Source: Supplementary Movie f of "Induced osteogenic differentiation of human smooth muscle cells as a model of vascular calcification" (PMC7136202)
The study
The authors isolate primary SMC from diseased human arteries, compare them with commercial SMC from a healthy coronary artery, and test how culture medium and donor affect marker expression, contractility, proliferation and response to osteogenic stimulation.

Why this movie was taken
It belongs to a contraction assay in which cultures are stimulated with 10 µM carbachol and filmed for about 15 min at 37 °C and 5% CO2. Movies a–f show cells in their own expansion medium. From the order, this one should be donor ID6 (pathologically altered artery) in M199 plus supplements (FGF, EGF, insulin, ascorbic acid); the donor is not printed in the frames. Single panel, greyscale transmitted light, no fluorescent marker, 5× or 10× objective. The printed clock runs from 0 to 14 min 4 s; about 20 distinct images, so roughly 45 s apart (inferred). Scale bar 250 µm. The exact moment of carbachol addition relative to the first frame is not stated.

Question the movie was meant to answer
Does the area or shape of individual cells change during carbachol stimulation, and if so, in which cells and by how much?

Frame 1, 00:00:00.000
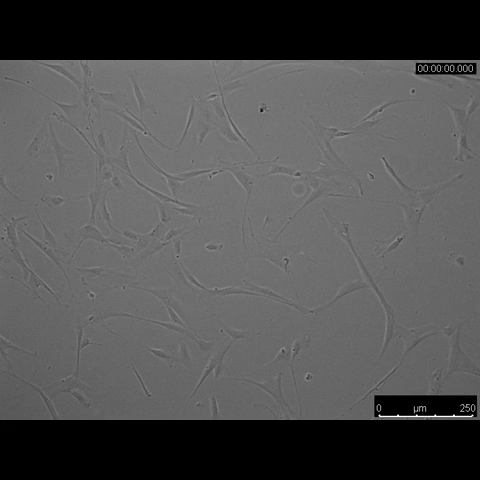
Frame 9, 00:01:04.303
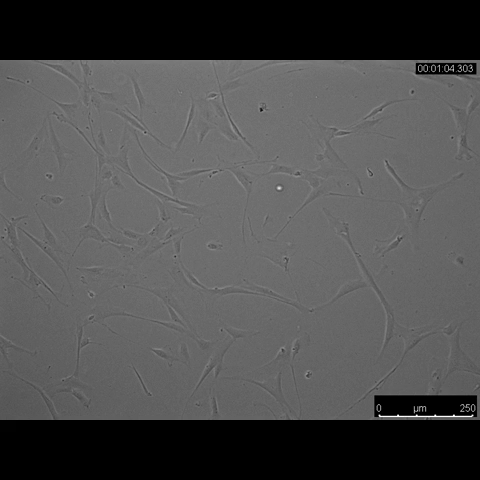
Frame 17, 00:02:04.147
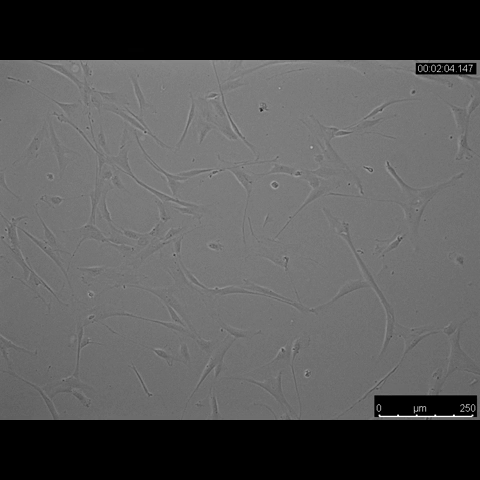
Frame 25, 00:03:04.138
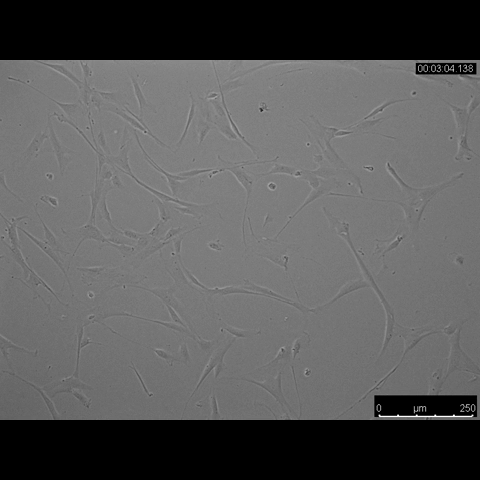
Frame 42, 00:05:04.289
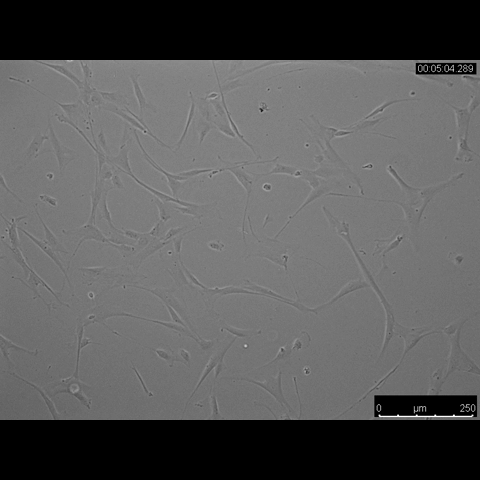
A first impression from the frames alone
Retraction appears selective for cells with few anchors, so the assay may report adhesion strength more than contractility. Frames: large length losses occur in slender isolated cells, small cells, single arms of multipolar cells and free flaps, while the long linked spindles hold their ends. Known: an anchored cell can raise force nearly isometrically and show no area loss. Inference: a low number of responding cells could reflect firm anchorage instead of low contractile ability, so comparing donors or media by area alone could be confounded by adhesion. The selectivity is judged by eye, not by a blinded count.

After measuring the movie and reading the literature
Cell retraction is real, anchor selectivity is unproven
In one movie 13 of 50 scored muscle cells pulled in an end, but free ends did so no more often (10 of 50) than ends touching another cell (4 of 20), and the idea that adhesion may limit this test is already in the paper.

The first reader saw small or loosely attached cells retract while long linked spindles stayed put, and suspected that the assay reports grip as much as pull. Retraction is real, but the count does not show selectivity for poorly anchored cells, and the suspicion is already in print. The tests that could settle it (traction, adhesion, an unstimulated control) cannot be run on this movie.

In 50 scored cells, 13 pulled in an end by at least 21 µm. Free ends retracted in 10 of 50 cases and ends touching another cell in 4 of 20, the same rate. Unlinked cells retracted in 2 of 8 and linked cells in 11 of 42. Short cells retracted more often than long ones, 10 of 30 against 3 of 20, which is compatible with chance (p=0.20). The scoring was unblinded and the sample of unlinked cells is small.

The impression has a basis: 17 of 20 long cells held their ends. But a link joining two cells parted and both ends recoiled, a linked cell at the right edge lost an arm, and a linked mid-field cell collapsed, while several small or isolated cells barely changed. An automated measure first favoured small objects (p=0.009), then lost significance without debris (p=0.19). None of five other movies shows clear size selectivity, although the measure picks out the strongly contracting healthy-donor movie (38% of cell pixels lost).

I tested whether retractions are sudden. Image pattern along the path was lost in 11 of 13 retractors and in none of 8 controls; only 5 of 13 lost half or more in one minute, at scattered times. The isolated slender cell and the flap cell are clear cases. The rest were gradual.

My best reading, an inference at about 45%, is that on stiff plastic area often falls when an attachment gives way under tension, wherever it is. Ordinary motility or tail release and weak active contraction remain live. Carbachol's part cannot be judged, since no unstimulated movie is listed and the time of addition is not given.

The source paper says stronger adhesion in DMEM- and M199-based media might limit contractility. Its Figure 3 panel for this donor appears to show this field and to outline two of the retractors, without counts. PMC8830533 states that on plastic or glass area change reflects membrane retraction rather than contraction. What remains new is only the within-field count, and that is negative for contact. A blinded count with a vehicle control would be the useful next step.

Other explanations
1. Ordinary motility, tail release, or handling or light stress unrelated to carbachol (about 25%). For: small cells respread and change shape (x150-190 y290, x42 y138); per-minute loss rises to the end; no vehicle run is listed in the supplement and the drug time is not given. Against: larger change in movie a, but donor and medium differ there.

2. Weak active contraction with cell-to-cell differences in contractile ability (about 20%). For: 8 of 13 retractions are gradual; the donor differences the paper reports. Against: changes are local to one end in many cells, and start at different times. Not excluded, force is unmeasured.

3. Selection by eye or by the metric as the main source of the apparent selectivity (about 60%; not exclusive of the above). For: p=0.009 became 0.19 without debris; small objects need fewer lost pixels to score high; contact count is flat. Against: a twofold mean difference by size remains.

4. Drift, focus or repeated frames producing the retractions (under 3%). Drift is below 1 px, 0 of 8 control paths fall below 0.5, and 1.1% of pixels are lost in the first minute.

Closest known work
Nearest: PMC8830533 (opened at passages): vascular SMC area after angiotensin II or carbachol; on plastic or glass area changes reflect membrane retraction rather than contraction; on 12 kPa gels area falls as traction rises. Same concept and the proposed traction test; differs in pliable gels and no contact scoring found in the passages read.
PMC7136202 (source, opened): same assay and same adhesion caveat, by medium; no within-field selectivity.
PMC9818396 (opened at passages): rigid surfaces limit or prohibit seeing regular contractile responses; uses spheroids.
PMC10165398 (opened at passages): partial loss of adhesion triggers actomyosin-dependent rounding with retraction fibres; forced detachment, non-muscle cells.
PMC4351978 (opened at passages): angiotensin II raises vascular SMC stiffness and adhesion to collagen together; AFM, no shortening.
PMC6414652 (abstract in search only): adhesion failure causes sudden recoil in fibrous matrices.
Left as new: only a within-field count of which ends retract, and here it is negative for contact.

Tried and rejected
Component-size result p=0.009 rejected as support: debris and floating particles contributed, p=0.19 without them. 'Retractions are mostly abrupt' rejected: only 5 of 13 are mainly one-step. Tip thresholds 4, 6, 8, 12 px gave no dependence on contact or length. ID6 in M199 (f, 13% lost) against ID6 in VascuLife (j, 7%), and ID5 in M199 (e, 4%) against VascuLife (i, 7%), were set aside as tests of medium adhesion, because i and j are at half magnification; the ID6 pair runs against less retraction in M199. Drift and repeated frames checked. The hand count was made after seeing the last frame, so it is not blinded; cell c29b is at the 21 µm threshold and c56 recovers its image, so both are doubtful.

